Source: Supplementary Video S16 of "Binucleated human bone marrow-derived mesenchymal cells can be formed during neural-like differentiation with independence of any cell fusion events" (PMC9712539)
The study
The authors culture human bone marrow-derived mesenchymal stromal cells (hBM-MSCs, from healthy adult donors, passage 3-4) in a neural induction medium (retinoic acid, dibutyryl cAMP, BDNF, GDNF, IGF-1) and follow the shape of living cells and their nuclei by time-lapse microscopy.

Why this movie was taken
It is one of a set that follows nuclear shape alongside cell shape in individual cells. Cells were transfected with histone H2B-GFP (green, labels chromatin and so the nucleus) one day before neural differentiation began; not every cell is labelled. Green is overlaid on a greyscale transmitted-light image (it looks like phase contrast). Single panel; a white arrow in the first frame points to one cell. Cells sit in a gridded imaging dish. Widefield microscope, 37 °C; images every 30 min within the first 71 h after induction medium was added. The exact span of this clip is not stated, and no clock or scale bar is visible in the first and last frames.

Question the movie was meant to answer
How does the shape of the nucleus relate to the shape of the cell over time?

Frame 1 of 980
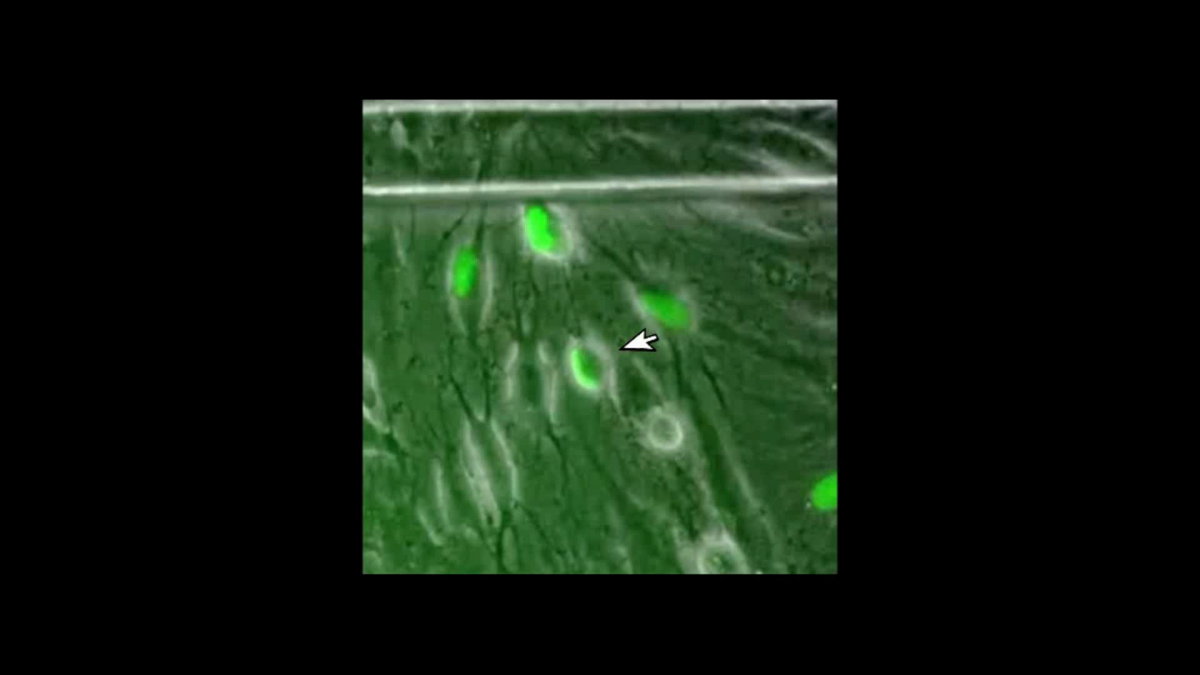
These stromal cells are normally flat, spread and fibroblast-like. Actin stress fibres pull on matrix adhesions and, in adherent cells generally, press on the nucleus through LINC complexes, while lamin A/C and chromatin resist. Nuclear shape therefore reports a balance between cytoskeletal force and nuclear stiffness. The induction medium combines retinoic acid, which acts through nuclear receptors, dibutyryl cAMP, which activates PKA and often weakens RhoA-driven contractility, and trophic factors. The experiment asks whether the nucleus follows the cell as it rounds up or extends processes, or changes shape on its own. H2B-GFP outlines the chromatin.

Several cells already look retracted rather than fully spread: their bodies are narrow and thick enough to give bright phase halos, and thin, sometimes forked processes run from them between neighbours. One unlabelled cell is rounded. The shapes suggest that the response to induction has begun, although the clip's start time is unknown and crowding could also elongate cells. The labelled nuclei are in interphase, with no condensed chromosomes. Most are smooth ovals, and one near the grid line is indented along one side. The arrowed cell has a compact body and an off-centre, elongated nucleus, brighter along one edge, probably because it is tilted or thicker there.

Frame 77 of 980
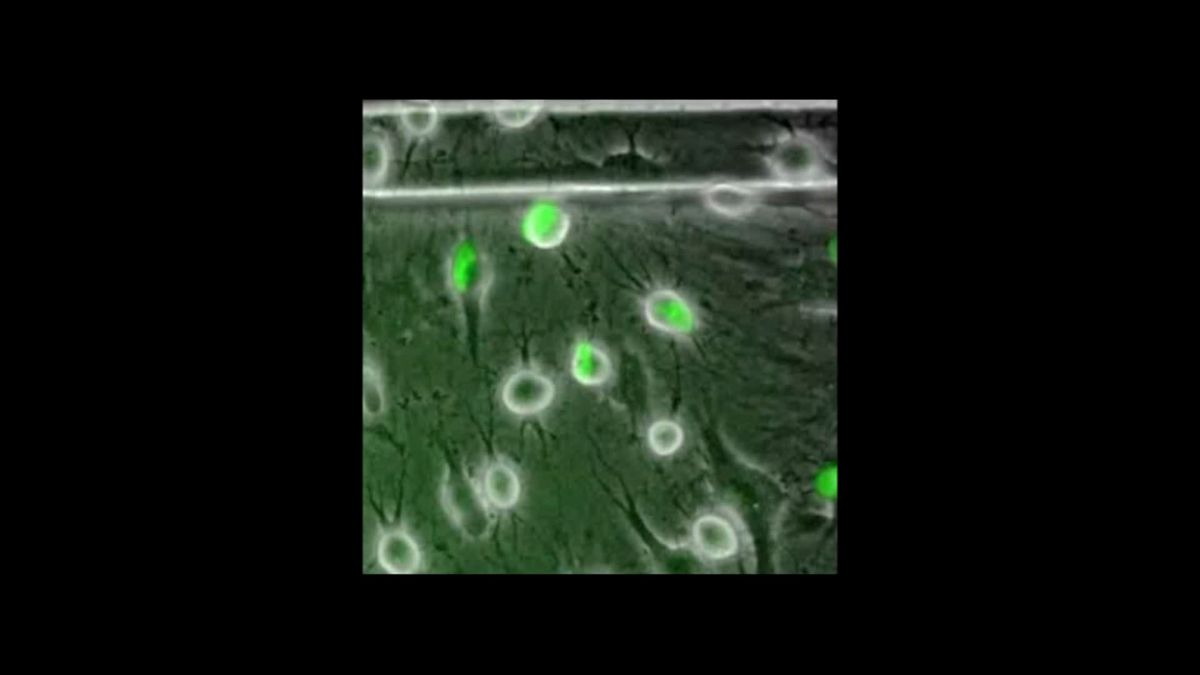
The cells are pulling in their spread cytoplasm and rounding up across the field. Narrow bodies have become compact and thick, with sharp phase halos, so the response is more advanced than before. Most of the thin, forked processes look like residues left behind as the cell margin withdraws, not new outgrowths: the unlabelled neighbour beside the marked cell shrinks to a ball while its branches stay behind. Loss of stress fibres and adhesions, perhaps helped by cAMP/PKA, would explain this, though stress-induced retraction could look similar. Mitotic rounding is unlikely in the labelled cells, because their H2B-GFP shows no condensed chromosomes.

Nuclei respond unequally. By the grid line, the indentation gradually fills out and the nucleus becomes rounder with its cell. The marked cell's nucleus stays elongated and pressed to one side, becoming straighter and more irregular inside a nearly round body. A labelled cell that remains tapered keeps a long nucleus. Nuclear shape therefore does not simply copy the cell outline; internal forces or nuclear stiffness probably contribute.

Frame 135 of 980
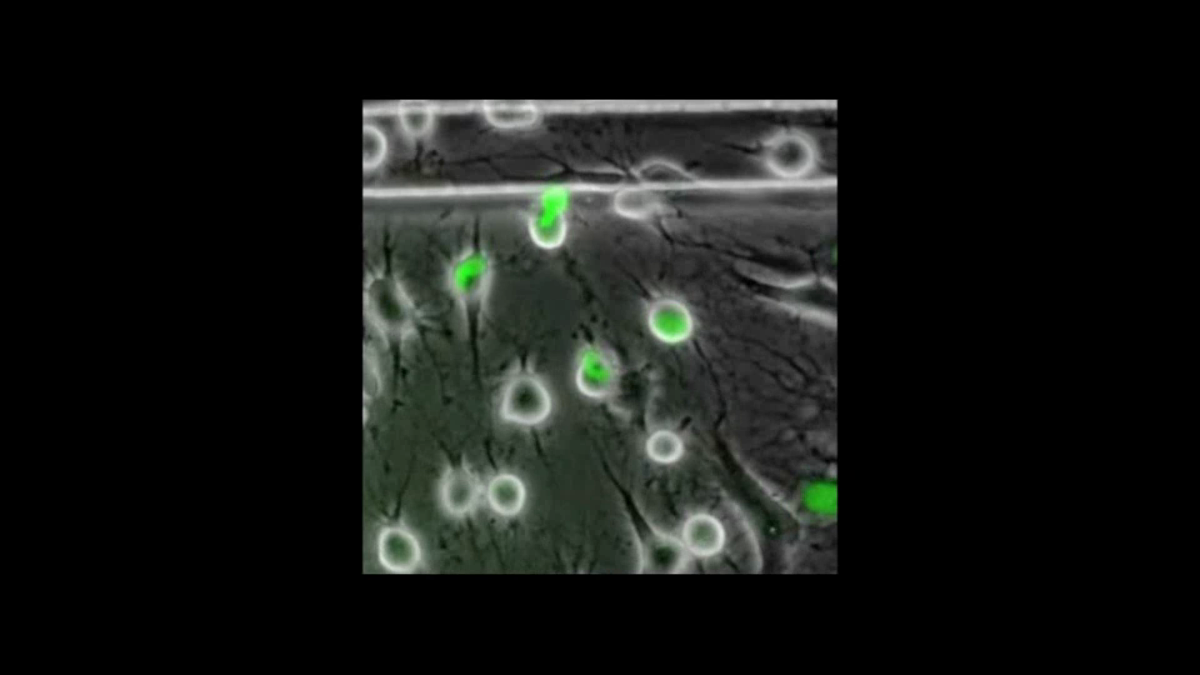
The grid-line cell has stayed compact while its nucleus deforms strongly, so my earlier suggestion that this nucleus simply rounds up with its cell was only temporarily true. The chromatin shifts to one side, lengthens into a lobe projecting beyond the bright cell rim, then swings around the body and narrows at a waist, giving two lobes. The nucleus is probably being squeezed into a protrusion by cortical actomyosin, or pulled and turned by microtubule motors; H2B-GFP alone cannot separate these. The lobes remain joined, with no chromosome condensation or separation visible, so this does not look like mitosis.

Other nuclei take different paths. To that cell's right, an oval cell rounds and its off-centre nucleus becomes round and central, as expected if cytoskeletal tension falls evenly. The marked cell's nucleus broadens and gains a dark gap, possibly a fold or nucleolus. The tapered cell's nucleus shortens, tilts and notches late, as its body compacts while its trailing process persists.

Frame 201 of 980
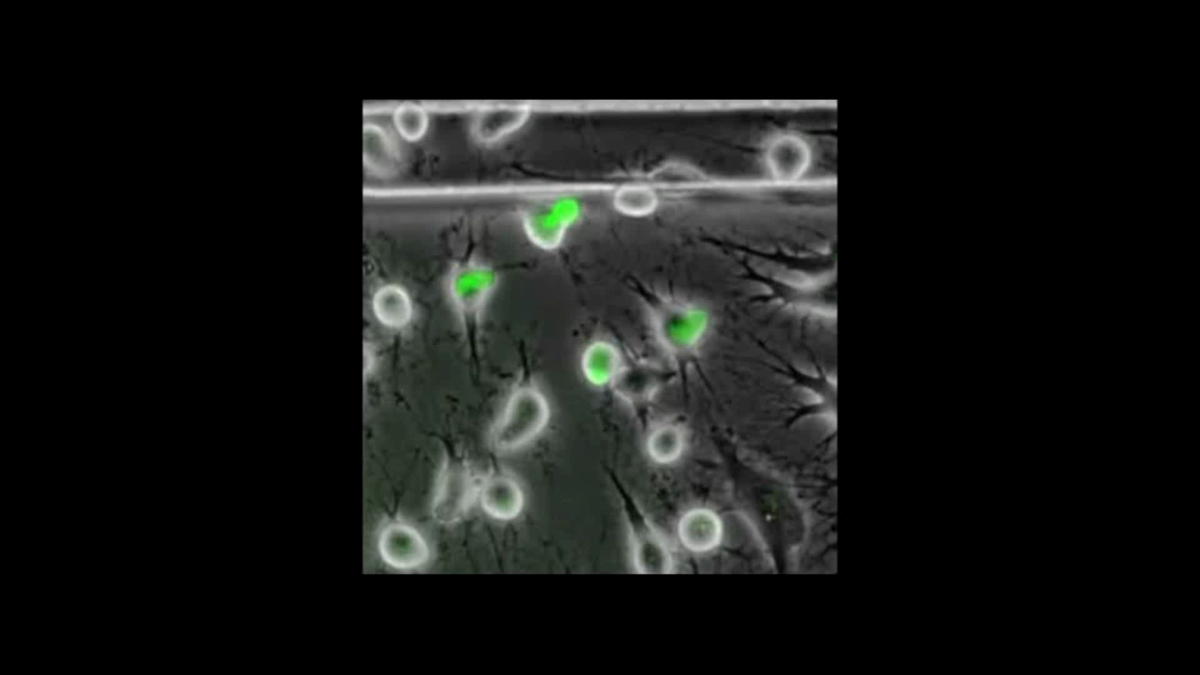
The compact cells are not resting: their bodies and nuclei keep changing shape. The unlabelled cell beside the marked cell repeatedly elongates, bends and tapers in new directions, suggesting an active, shifting actomyosin cortex. Loss of contractility alone therefore no longer explains the rounded state well.

The marked cell's lobed nucleus becomes nearly round as its body rounds, then stretches toward the opposite side and ends as a smoother oval with uneven H2B-GFP signal. The round nucleus to the right, which I linked to evenly falling tension, follows the reverse path: it moves off-centre, notches, and lengthens in changing directions while its cell loses the crisp round rim and shows radiating processes. These may be new outgrowths or re-used residues. Such reversibility suggests elastic deformation or reorientation under changing cytoskeletal forces, although tilting would also alter the outline.

The grid-line nucleus keeps its two joined lobes as the outer one swings sideways, so its constriction is longer-lived. No labelled nucleus visibly divides.

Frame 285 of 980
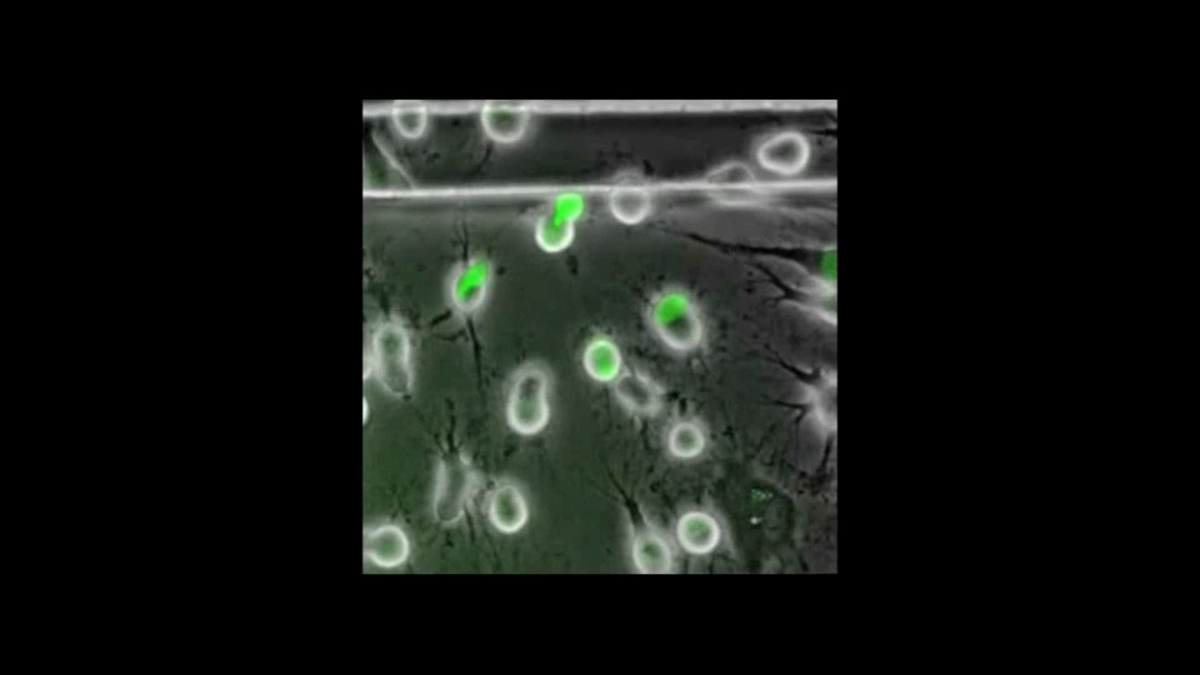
The nuclei are now being carried around inside the compact cells as well as deformed. The right-hand cell shows it best: its nucleus leaves one edge, looks round as it passes the centre, and reaches the opposite edge. It then follows the margin along the lower side and up the far side to a pole of the oval body, about three quarters of a turn in roughly the last two hours. Dark processes on two opposite sides keep their places during most of this sweep, so the nucleus is moving within the cell rather than the whole cell turning. Dynein and kinesin pulling through LINC complexes, or cortical actomyosin flow, could do this; H2B-GFP cannot tell them apart. Quick recovery of round outlines again favours elastic deformation or turning over lasting damage.

The unlabelled neighbour of the marked cell swings its narrow end, pinches at a waist and finally shifts its bulk to the other end, supporting an active cortex. In the tapered cell the nucleus swings into line with the narrowing body. The marked cell's nucleus lengthens briefly, then rounds with its cell.

The grid-line nucleus keeps its waist even as its body rounds, so that constriction is not set by overall cell shape.

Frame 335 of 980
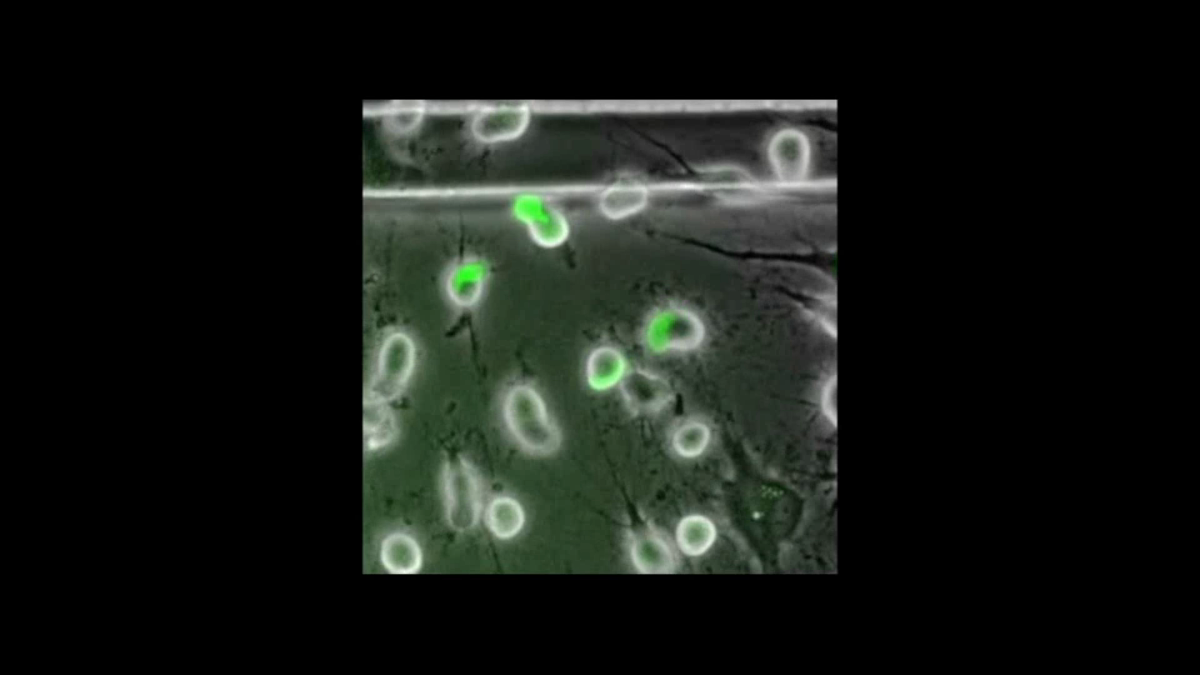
In the right-hand cell, the nucleus keeps circulating around the cell periphery. It passes from one pole along the flank to the opposite pole, continues without stopping up the far side, and passes its starting pole to reach the first flank again: about 1.2 laps in three hours, in half-hourly steps of roughly 45-110 degrees. At most positions the H2B-GFP mass bends into a bean or cap against the margin, as expected for a deformable nucleus pressed outward by the cytoplasm. Circulating cortical actomyosin flow or dynein pulling could drive this. The body axis turns too, probably because the nucleus bulges the cortex as it goes, since the cell's processes stayed in place while the nucleus passed them earlier.

In the grid-line cell the outer lobe swings to the other side with its waist intact, so the constriction travels with the nucleus. Late on, the tapered cell rounds while its nucleus tilts into a peripheral cap, and the marked cell's nucleus shifts to one edge. Rounder cells therefore do not guarantee rounder nuclei.

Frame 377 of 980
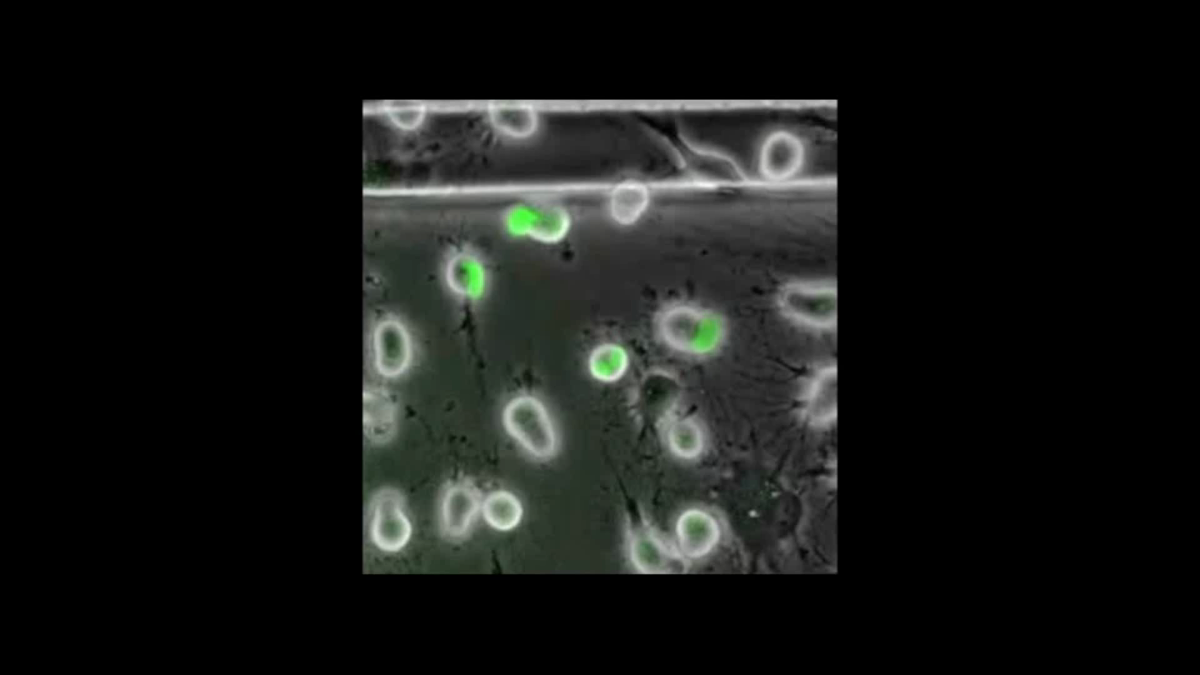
The right-hand cell's nucleus completes about 1.4 more laps of the cell edge in two and a half hours. The simplest reading is travel in one direction, since it appears in turn at one side, the far side, the top, back at the start, along the bottom, then at the far side again. Some half-hourly steps are large enough to hide reversals. The body's long axis turns with it and the nucleus stays at a pole, so it probably deforms the cortex as it is carried. In closely related cultures, nuclei change position while the cell's projections stay fixed, so whole-cell rotation is not needed [PMC10848534]. The H2B-GFP mass varies between bean, oval and cap.

The tapered cell's nucleus slides around the edge in the opposite sense while its trailing process stays put, which favours forces within each cell, such as cortical flow or dynein, over shared drift or cell rotation.

The marked cell briefly pushes a nuclear lobe toward its neighbour, then rounds; its nucleus recentres but keeps a dark cleft. The grid-line nucleus swings back and forth. Its waist softens midway and then sharpens, so that constriction is more adjustable than I suggested.

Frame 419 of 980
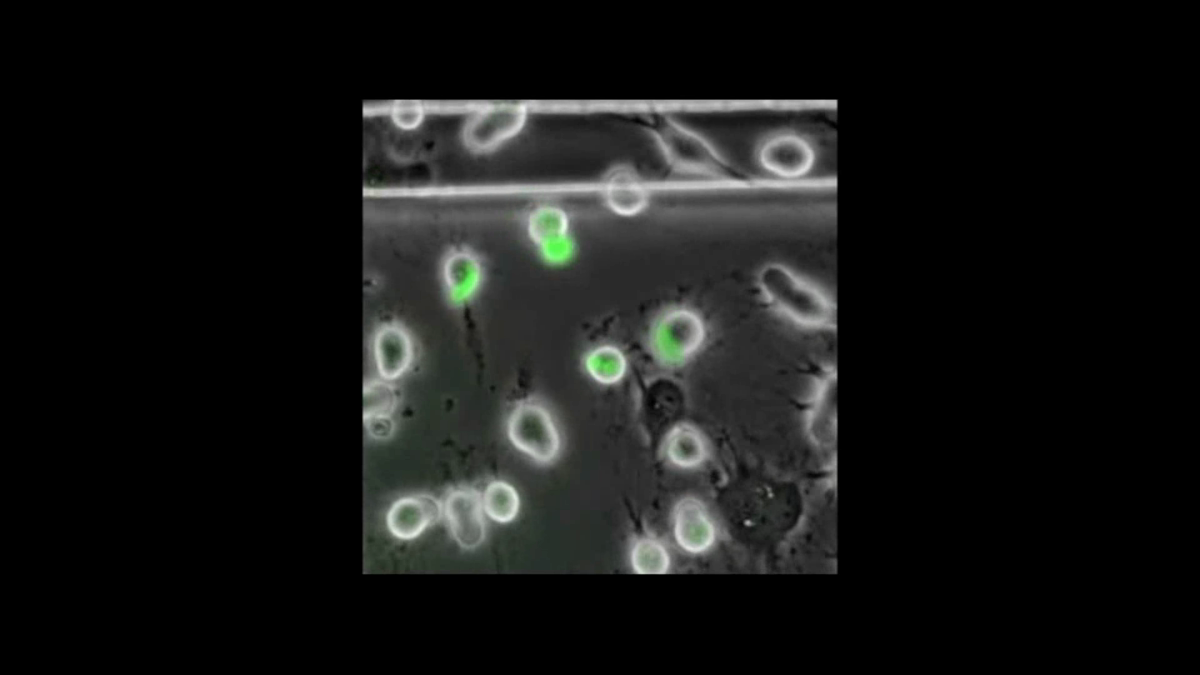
The right-hand cell is still carrying its nucleus around the periphery, and the travel is stop-and-go. The nucleus barely moves in two of the five half-hour steps and turns about 70-80 degrees in each of the others, appearing along the upper flank, at the opposite pole and below it, the same direction as before. This strengthens the one-way reading. The nucleus flattens from a plump oval into a dimmer crescent as the body rounds, so here too a rounder cell has a less round nucleus. Intermittent dynein pulling or bursts of cortical flow could explain the pauses.

In the grid-line cell, the outer lobe stays put at first, then swings under the body late on. Most H2B-GFP now sits in this compact ball. The body keeps a diffuse signal, roughly a quarter of the ball's but several times that of unlabelled round neighbours. The nucleus may be largely displaced into the ball, but glow from the ball and a thin or out-of-focus lobe could both contribute.

The tapered cell's nucleus stretches along its flank toward the fixed process, while the marked cell's clefted nucleus shifts slightly off-centre. Beside the marked cell, an unlabelled cell loses its halo and flattens into a phase-dark sheet, so compaction is already reversible in some cells.

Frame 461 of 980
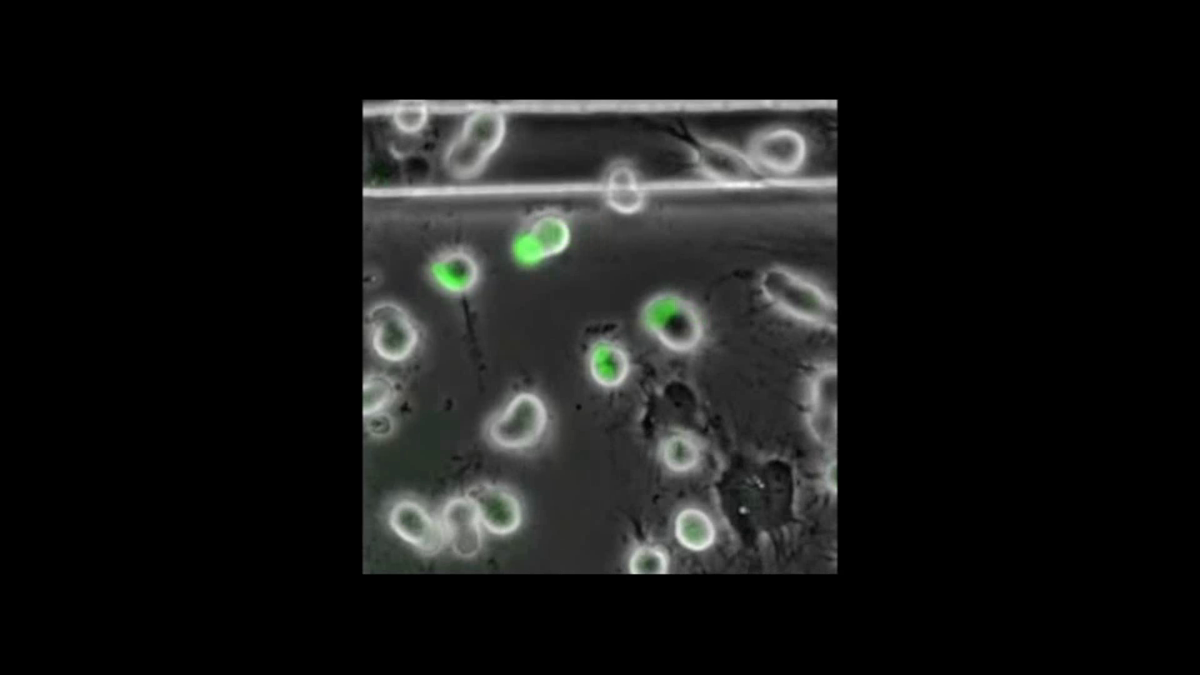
In the right-hand cell, the nucleus makes most of another lap around the cell edge, again in the same direction. It passes through the lower side, far flank, top and part of the near flank in successive steps of roughly 25-75 degrees, so one-way circulation is now well supported. The long axis turns with it and the nucleus stays at a pole, changing from crescent to bar to plump cap. Persistent cortical flow or dynein pulling remain possible.

The tapered cell's nucleus slides the opposite way, past its fixed process, so the direction of travel is set within each cell. The grid-line nucleus swings gradually to one side, then appears on the other by an unresolved route. The marked cell's nucleus pushes out a lobe and stays bilobed as the body lengthens around it, without condensed chromosomes, suggesting sustained constriction rather than division.

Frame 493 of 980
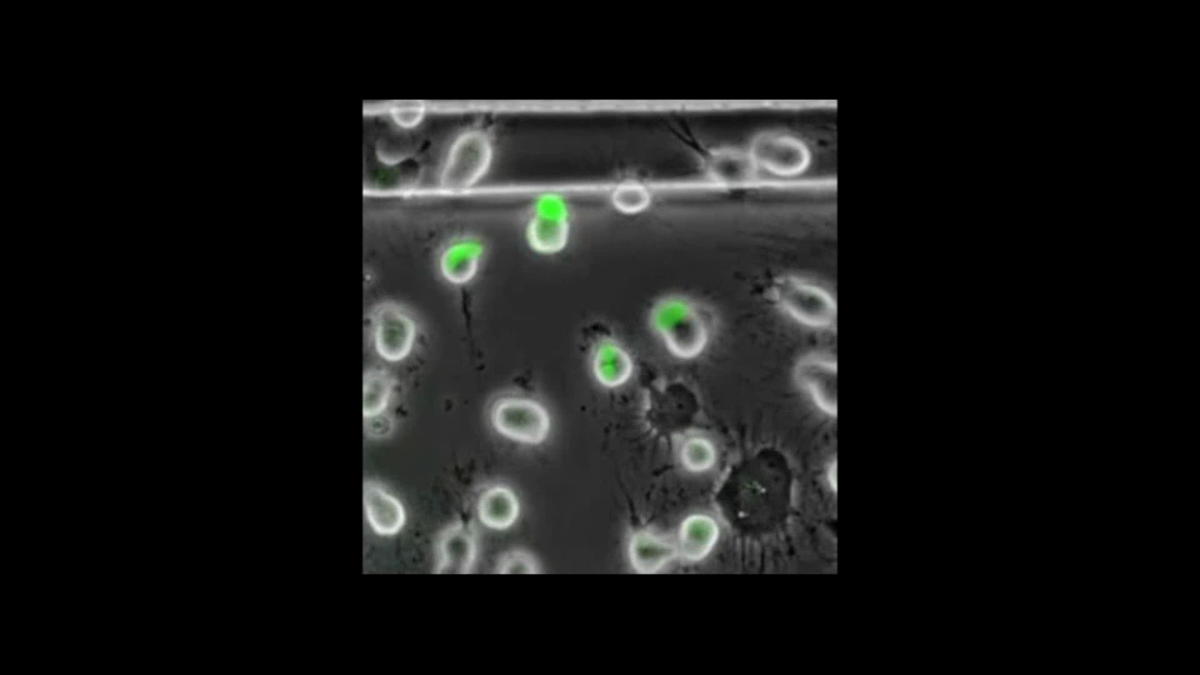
The tapered cell is turning its nucleus about 40% of the way around its edge in two hours, in steady steps and in the same sense as before, from beside the fixed process along the far flank to the opposite pole. The H2B-GFP mass is a teardrop whose pointed end leads throughout. That hints at pulling from the front, perhaps by dynein through LINC complexes, although flow past a curved cortex could shape it similarly.

The right-hand nucleus stays at one pole with only small shifts while other cells change, so its circulation really can pause.

In the grid-line cell, the nuclear ball and the cell body exchange sides in one unresolved step. The ball looks blurred beforehand and sharp afterwards, so the pair probably flipped through depth; squeezing through the waist into the other lobe is possible but less likely.

The marked cell's nucleus shortens into a compact outline for one image, then lengthens with its cleft plain again and no condensed chromosomes. The cleft is already visible while the outline is still short, so the two lobes probably persist and sometimes overlap in this flat view. In related cells, lobes of one nucleus can lie at different depths [PMC10848534].

